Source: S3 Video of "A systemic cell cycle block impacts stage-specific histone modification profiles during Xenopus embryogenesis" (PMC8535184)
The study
The authors block the cell cycle throughout Xenopus laevis embryos from early gastrula (stage NF10.5) with two DNA synthesis inhibitors, hydroxyurea and aphidicolin (HUA), follow development to the tadpole stage, and measure histone modifications by mass spectrometry. Control siblings (Mock) are kept in the solvent only, 2% DMSO in 0.1x MBS.

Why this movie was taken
It is the Mock control of a pair testing behaviour after touch stimulation; S4 Video shows HUA-treated embryos. It films a group of whole Mock embryos at stage NF33 (early tadpole). The embryos are wild type, with no fluorescent marker; the picture is an ordinary colour view, single panel, with black bars at the sides. The microscope, the time and manner of each touch, frame interval and scale are not given, and no clock or scale bar is visible in the first and last frames. The file has 725 frames, of which about 337 are distinct, so many are repeats.

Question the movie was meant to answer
Do control embryos at this stage move when touched and, if so, what kind of movement do they make, how far do they go, and how many of them take part?

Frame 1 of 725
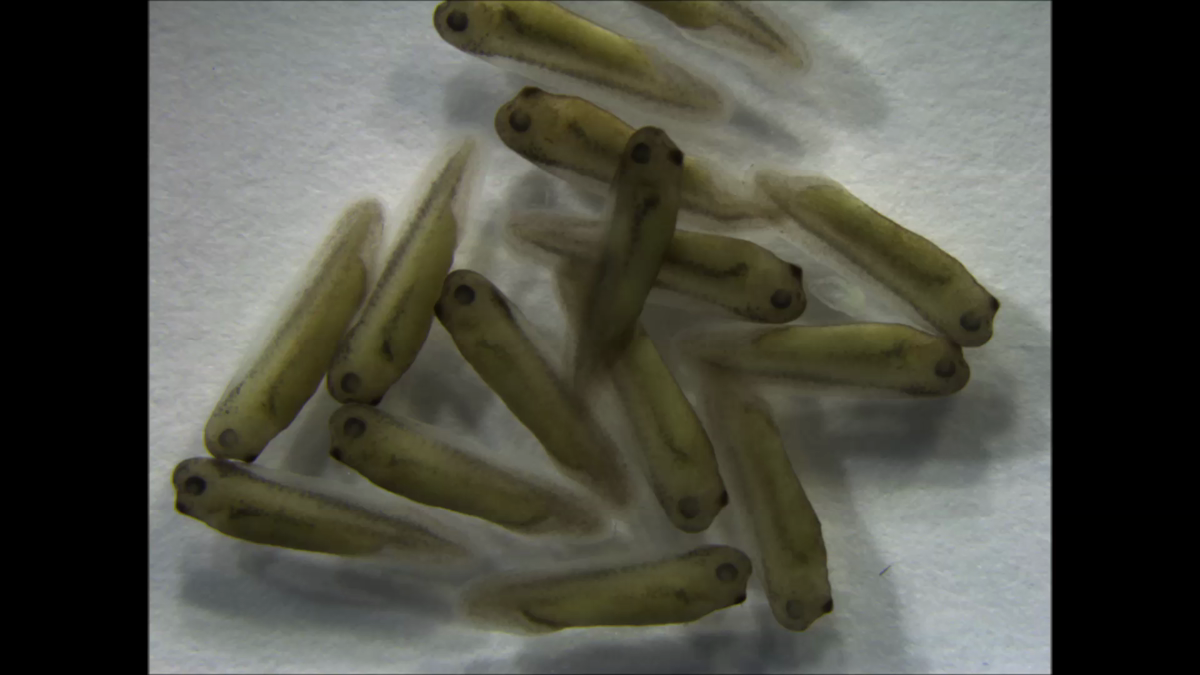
Each of the fifteen or so embryos here, one cut off by the field edge, carries the parts of a simple escape circuit. From other work on Xenopus, Rohon-Beard neurons in the dorsal spinal cord send free endings into the trunk and tail skin, while trigeminal neurons serve the head. A touch excites them, and they drive hindbrain and spinal interneurons. Motor neurons then contract the segmented myotomes, while glycinergic commissural neurons silence the opposite side, so the body bends left and right in turn. At earlier stages touch gives only a flexion or coil; by about this stage it can give sustained swimming. The test asks whether control siblings, whose cells could keep dividing, have a working path from skin to muscle.

The embryos look normally patterned for early tadpoles: a pigmented eye, a dark cement gland under the head, melanophores along the back and flank, a yolk-filled belly and a tail with a translucent fin. Most lie on their sides with nearly straight bodies and sharp outlines, some across one another, which suggests relaxed myotomes and a silent swimming circuit. That fits the low spontaneous activity of young tadpoles, but one frame cannot prove rest, and no probe is evident yet.

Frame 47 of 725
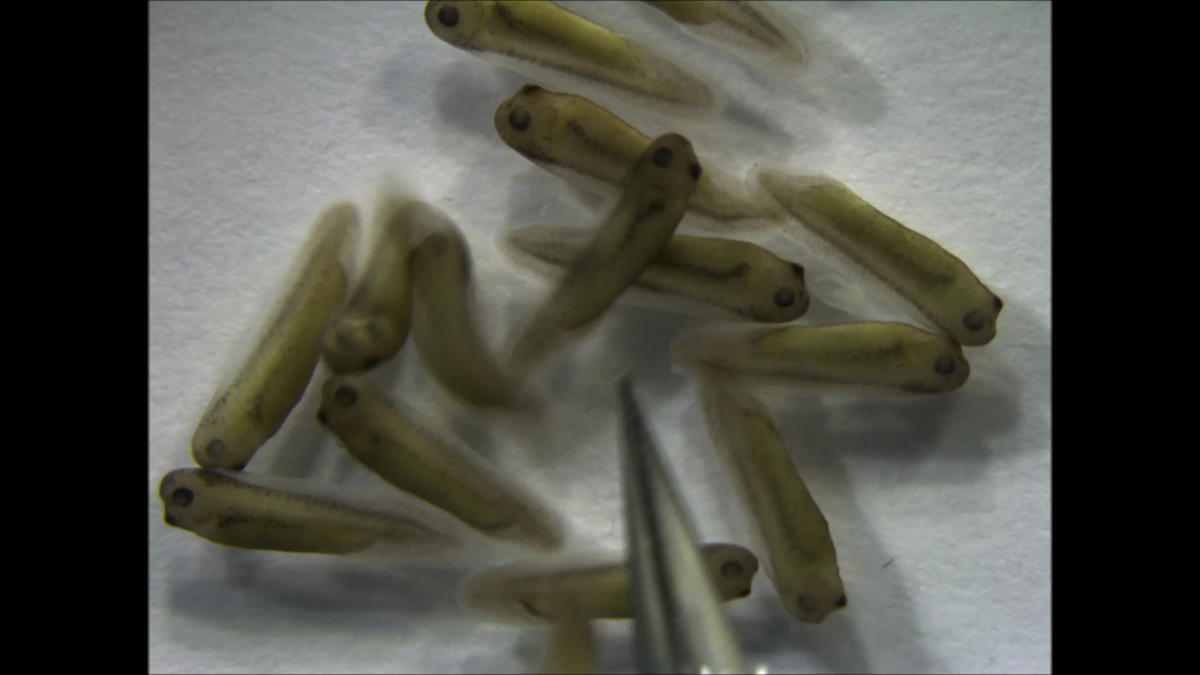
The touched embryo's escape circuit has evidently fired. While the forceps hovered among the embryos, perhaps without contact, all of them stayed nearly straight and still. Once the tip lay over the rear trunk of the central embryo, that animal left its place within a few frames; a blurred body at the lower field edge, off to one side of its resting heading, is probably it leaving. Travel over about a body length or more suggests swimming rather than a single flexion. Rohon-Beard endings in the trunk skin are the likely trigger, though its alternating bends were not caught and a push from the forceps may have contributed.

Two embryos farther left are now sharply bent, and they were recruited in order. The nearer one, whose tail lay beside the touched animal, curved first and was tightly bent two frames later; only then did its partner begin to bend and roll. Their myotomes are probably contracting on one side. That sequence fits contact passing along the group, from the fleeing animal or the shifting forceps tip to the first and from the first to the second, although stirred water could also act. The embryo lying across others has pivoted but stays straight, which fits passive displacement. Most others hardly moved, so the response is confined to part of the group.

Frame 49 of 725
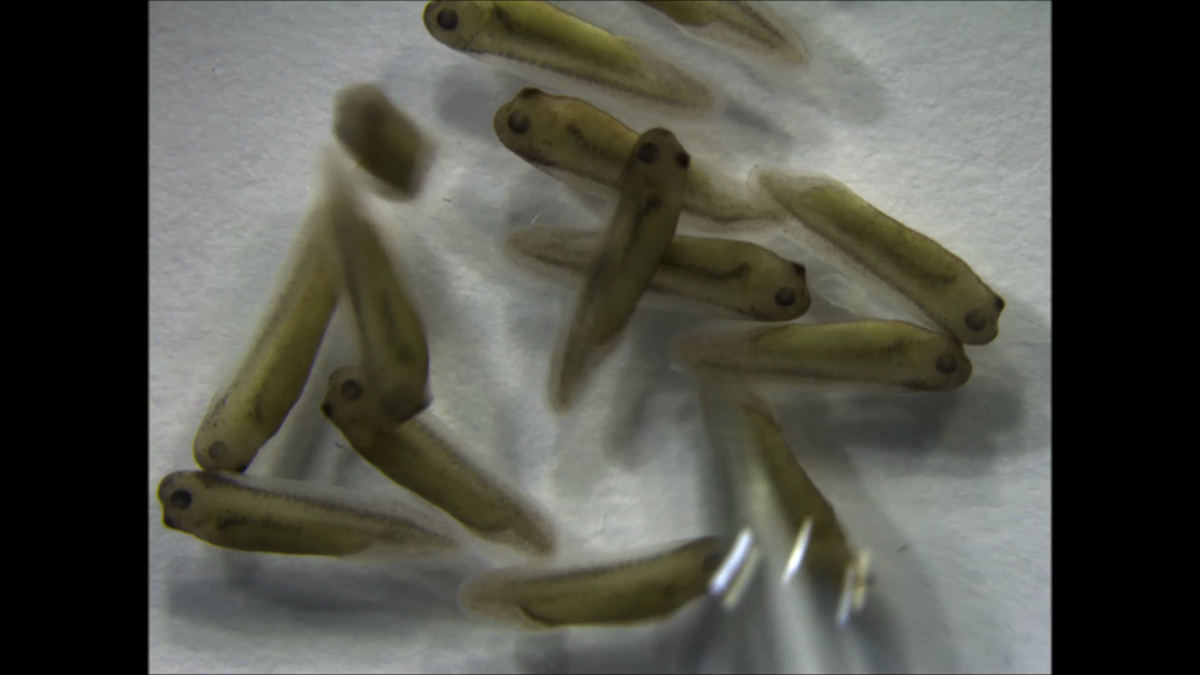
The escape response now carries a second embryo away. Of the two bent animals, the one whose head faced the upper field has left its place, and a short, out-of-focus body farther along that heading is probably it, seen nearly end-on as it rises off the dish floor. A passive push would hardly lift it, so its myotomes are probably driving active swimming, although no left-right cycle is resolved.

Its partner has lost its sharp bend and lies nearly straight, blurred, with its head over a neighbour. Such quick unbending fits a brief contraction on one side that has ended, or the middle of a swimming stroke.

The blurred body at the lower edge is gone, which supports the first embryo having swum out of view. The embryo lying across others turns a little further but stays straight, still consistent with passive displacement. The forceps have swept to the lower-right embryo, where no response is visible yet, and most others stay still.

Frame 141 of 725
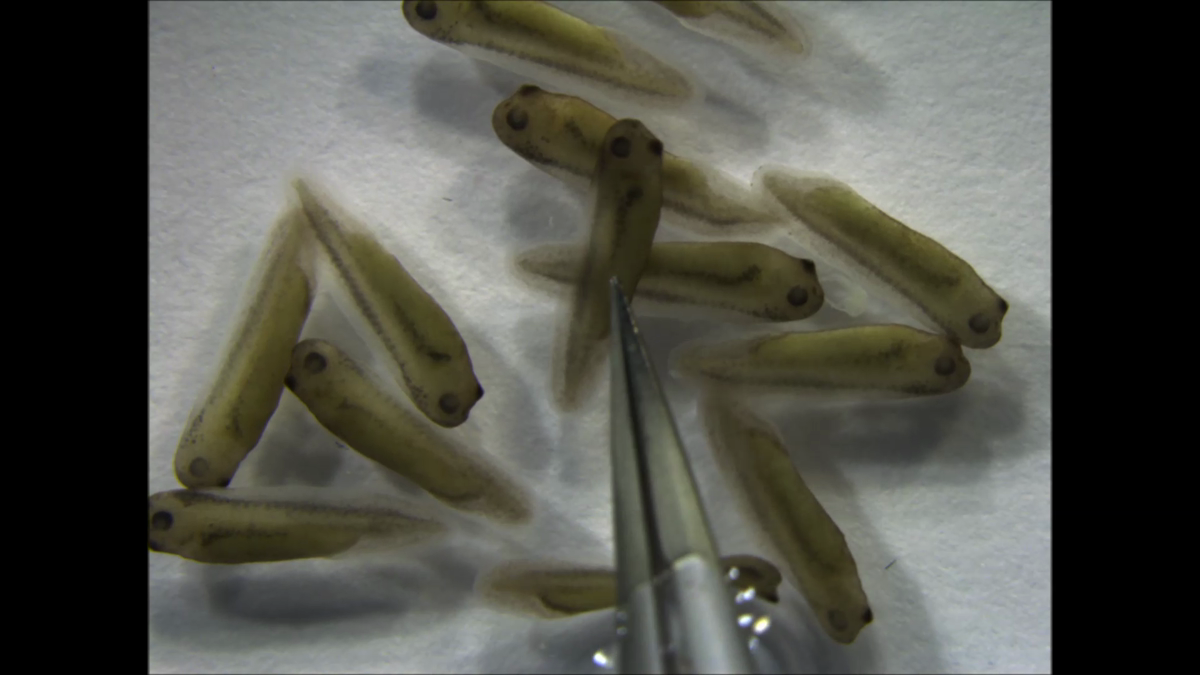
The circuit has gone quiet again in the embryos that remain. The second fleeing animal first kept going, blurred and slightly curved, and crossed the upper field edge within about six frames, with only its shadow trailing after it; that confirms active swimming rather than a push. Its partner settled at almost the same moment, straight and sharply outlined, with its head clear of the neighbour, and then held that pose. This favours a brief contraction or very short swim over a sustained bout, so its motor output has stopped while neither fleeing animal has come back into view. About thirteen embryos are left, nearly motionless through the pause, which supports low spontaneous activity: movement here follows disturbance.

The forceps have now returned, and the tip lies over the rear trunk of the embryo resting across others. Its myotomes show no bend yet, perhaps because the tip has not reached the skin or because excitation is below threshold. Small shifts of several straight embryos fit stirred water. The lowest embryo's thinner look is probably refraction around the forceps, not contraction.

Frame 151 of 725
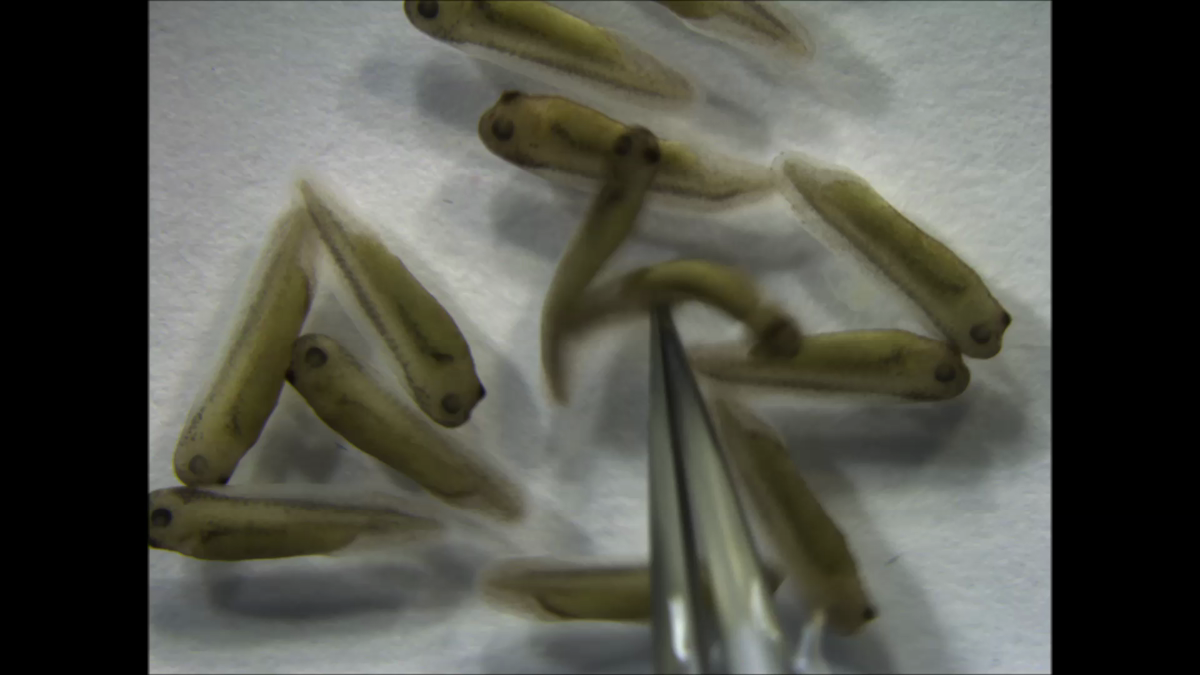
The touch circuit has now fired in the embryo lying beneath the crossing one, and its body has bent in two opposite directions in quick succession. It stayed straight until the forceps slid off the crossing animal's trunk and onto its own flank. Two frames later it was hooked tightly, head end swung back on the side away from the forceps; two frames after that it was nearly straight and slanted off its resting line. By now it is arched the other way around the tip, with its head swung down over a neighbour's tail. A hook, a straightening and an opposite arch are what myotomes of first one side and then the other would produce, so this looks like the opening alternation of swimming rather than one held coil. A roll of the whole body between frames could mimic the reversal, so it is not proof. Rohon-Beard endings in the trunk skin are the likely trigger. It has turned but not yet travelled away.

The crossing embryo, first under the tip without responding, now looks narrower, with a curved tail. It has probably rolled, and its own contraction may contribute, but a shove from its neighbour could explain both. The other embryos barely shift, so activation stays local.

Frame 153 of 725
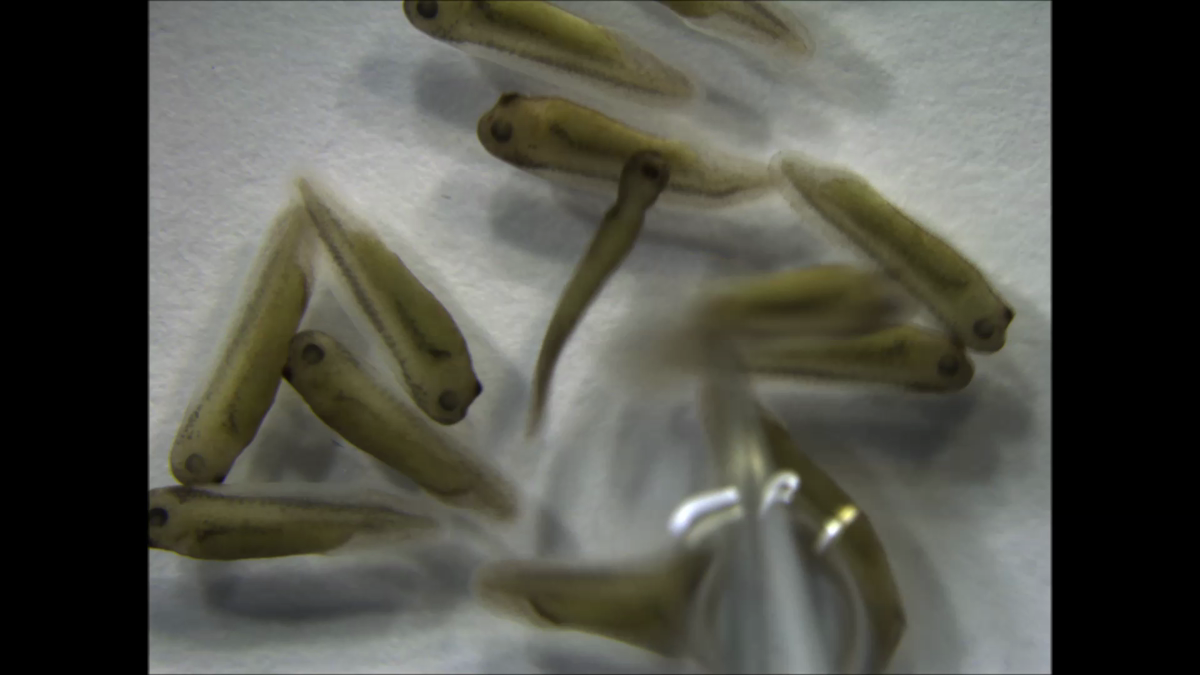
The touched embryo has released its arch and is starting to move off. Within a frame or two its trunk has straightened and its head has advanced by part of a body length, passing above the neighbour it had bent over, while its tail is smeared into a broad fan. The contracted myotomes have therefore relaxed and the tail is being swept rapidly. Coming straight after two opposite bends, this favours swimming strokes over a held coil, although the strokes run faster than the frames. The forceps are being lifted out toward the lower edge, so they are not dragging it headward, but recoil from the tip may help.

The crossing embryo has lost most of its tail curve and lies nearly straight and sharply outlined, still narrow as if resting belly-down or belly-up. This fits a passive shove or a brief contraction now over. The two lowest embryos appear bent only because the water surface curves around the forceps; the others stay quiet.

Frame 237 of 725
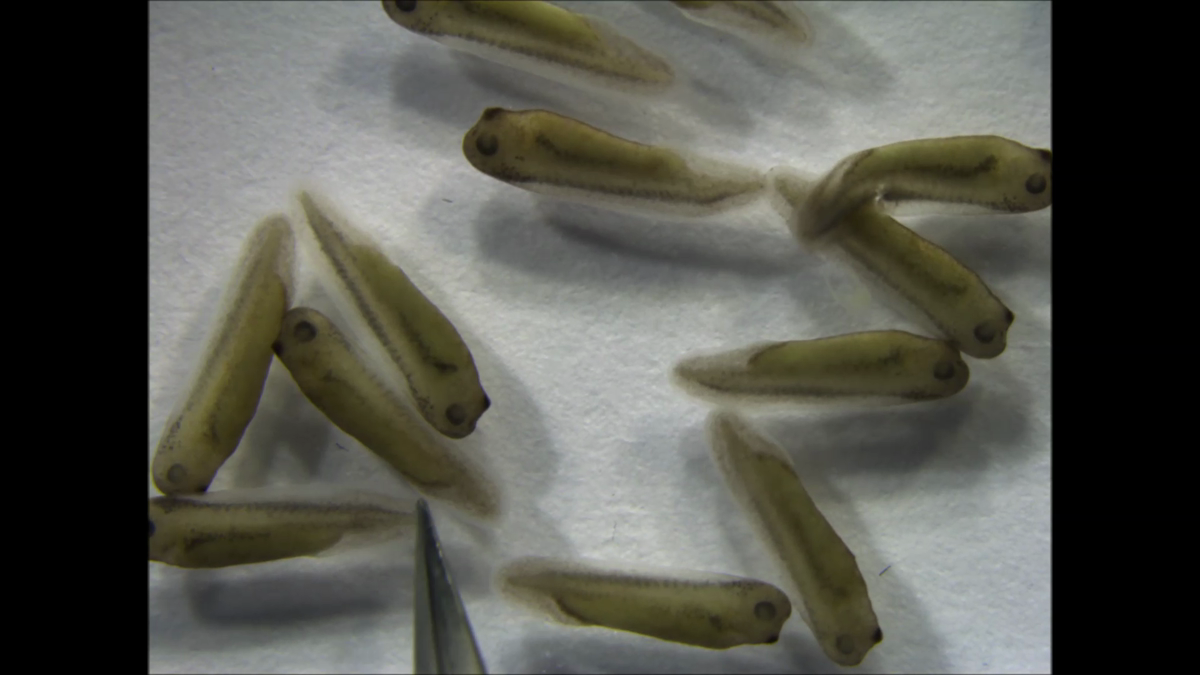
The touch has produced two outcomes of different reach. The arched embryo advanced about a body length, its tail trailing, then stopped across a neighbour, so its motor output was probably a short bout of swimming. As the advance ended, its tail dropped into a sharp fold within about two frames and has stayed folded ever since. A swimming stroke would relax quickly, so the neighbour may be propping the tail, though sustained contraction on one side is possible. Its later slow turning fits drift or settling better than swimming strokes.

The crossing embryo rolled back onto its side and lay still until the forceps tip reached its trunk. Its head and front trunk then blurred, its tail swung, and it moved headward over the two embryos in front of it and past the upper field edge, all within about ten frames. It swam on well beyond the tip's reach, so a push alone is unlikely, and Rohon-Beard endings in the trunk are the likely trigger. Its earlier lack of response therefore reflected a weak or missed touch rather than a broken circuit.

About twelve embryos remain, nearly still. The forceps tip now lies beside the tail of the lower-left one, which has not yet responded.

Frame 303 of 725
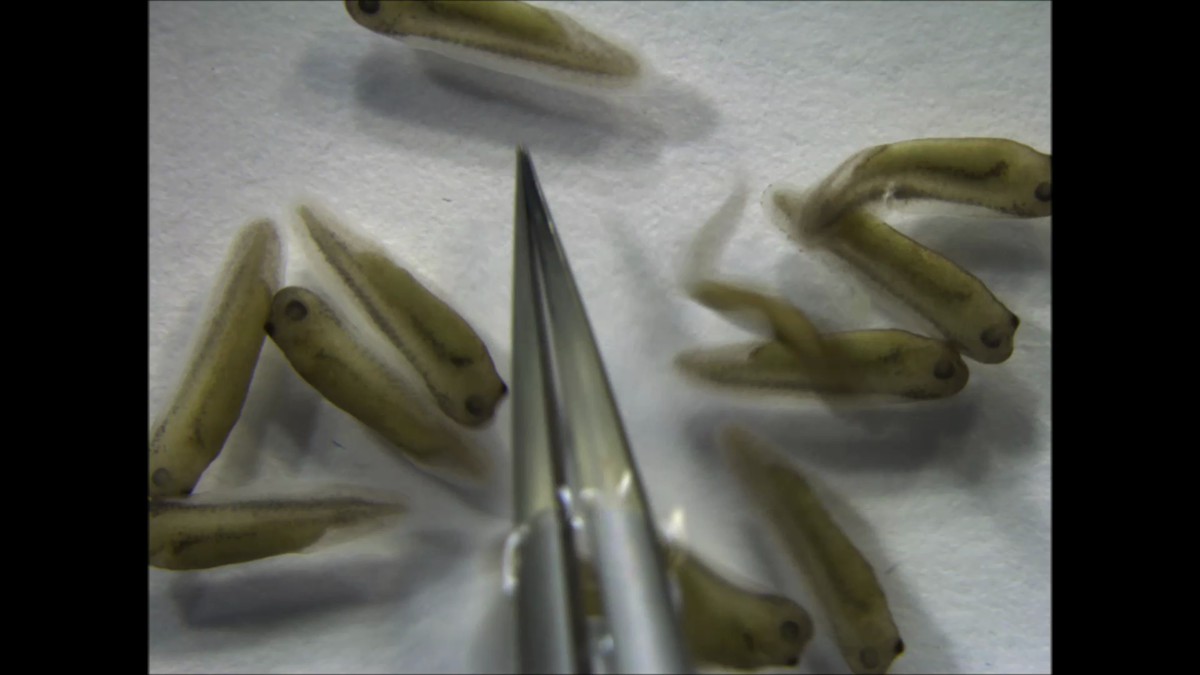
Swimming now shows its mechanics: the upper-central embryo is caught with its body in an S, the trunk and tail curving opposite ways. Myotomes on opposite sides must be contracting at different points along the body, as expected when a bending wave runs from head to tail. The start was caught too. The embryo lay still with the forceps beside its trunk for about ten frames; when the tip pressed further it shifted, curled within about four frames into a tight C with its head swung back, then shot off as the S, turned right round from its resting heading and about a body length away, over a neighbour. In other work, touched hatchling tadpoles likewise flex to one side before swimming off (PMC8699619).

Before that, a swimmer entered past the upper edge, far from the forceps, and two frames after last lying still the embryo at that edge was blurred beside it; within about two more frames one of the two had left. Collision is the likely trigger, though the blur hides contact. The other swam down through the group, first S-bent and then C-bent, and out below. A swimmer, probably the same one, soon came back up past the forceps, crossed the upper-central embryo without rousing it, and left above. If it is one animal, it covered several body lengths in about 30 frames. The left-hand group stayed straight despite the forceps lying over or close to them, though skin contact is uncertain.

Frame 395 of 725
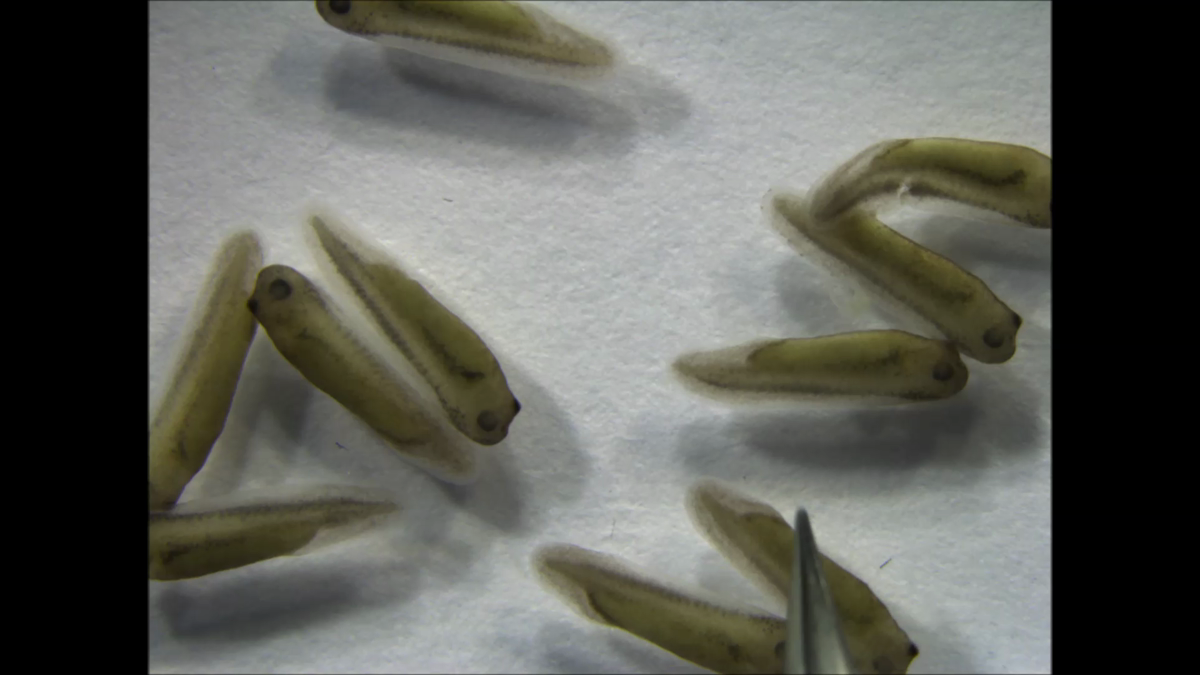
The S-shaped embryo kept its swimming rhythm going long enough to clear the group. It passed over the neighbour, turned nearly head-on, blurred and far from its shadow as if it had risen off the floor, then slid down along the side of the field and left at the lower-right corner about 16 frames after the S. It therefore travelled about two body lengths from its resting place before leaving, and perhaps farther, which fits a self-sustaining hindbrain and spinal rhythm outlasting a brief touch.

Ten embryos remain, sharply outlined and nearly still. The returning forceps slide from near the lower-right embryo's head back over its trunk, and its tail end swings gradually away as the tip advances, with no sharp bend. So slow a turn fits pushing or stirred water rather than myotome contraction. The tip may not yet have pressed the skin enough to fire Rohon-Beard neurons. The embryo at the right edge has slid slightly outward with its tail still folded across its neighbour; such persistence favours propping over contraction.

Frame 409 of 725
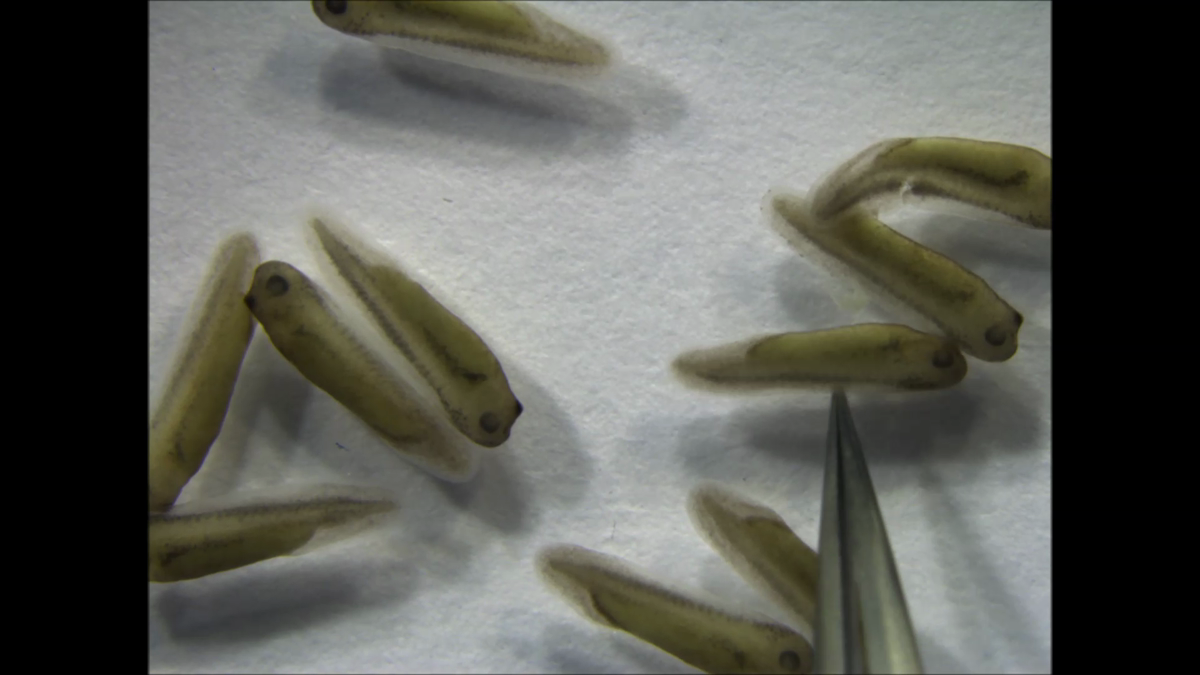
The touch circuit of the horizontal embryo in the right-hand group is being tested, but it has not yet visibly driven a swimming stroke. The forceps tip crosses to the animal's mid-trunk and meets its dorsal edge, where Rohon-Beard endings supply the skin and fin. The embryo holds still during the approach. Only in the last couple of frames do its head and trunk shift away from the tip, with more of the top of the head turning into view, while the tail end barely moves. This fits a small roll and push from the forceps. An incipient contraction of the far-side myotomes cannot be excluded, but the body stays sharp and nearly straight.

The lower-right embryo stays in place as the forceps leave it, with no delayed bend, which supports its earlier slow swing as passive and suggests the tip never stimulated its skin effectively. The other embryos remain quiet, so a moving probe nearby is not enough to recruit them.

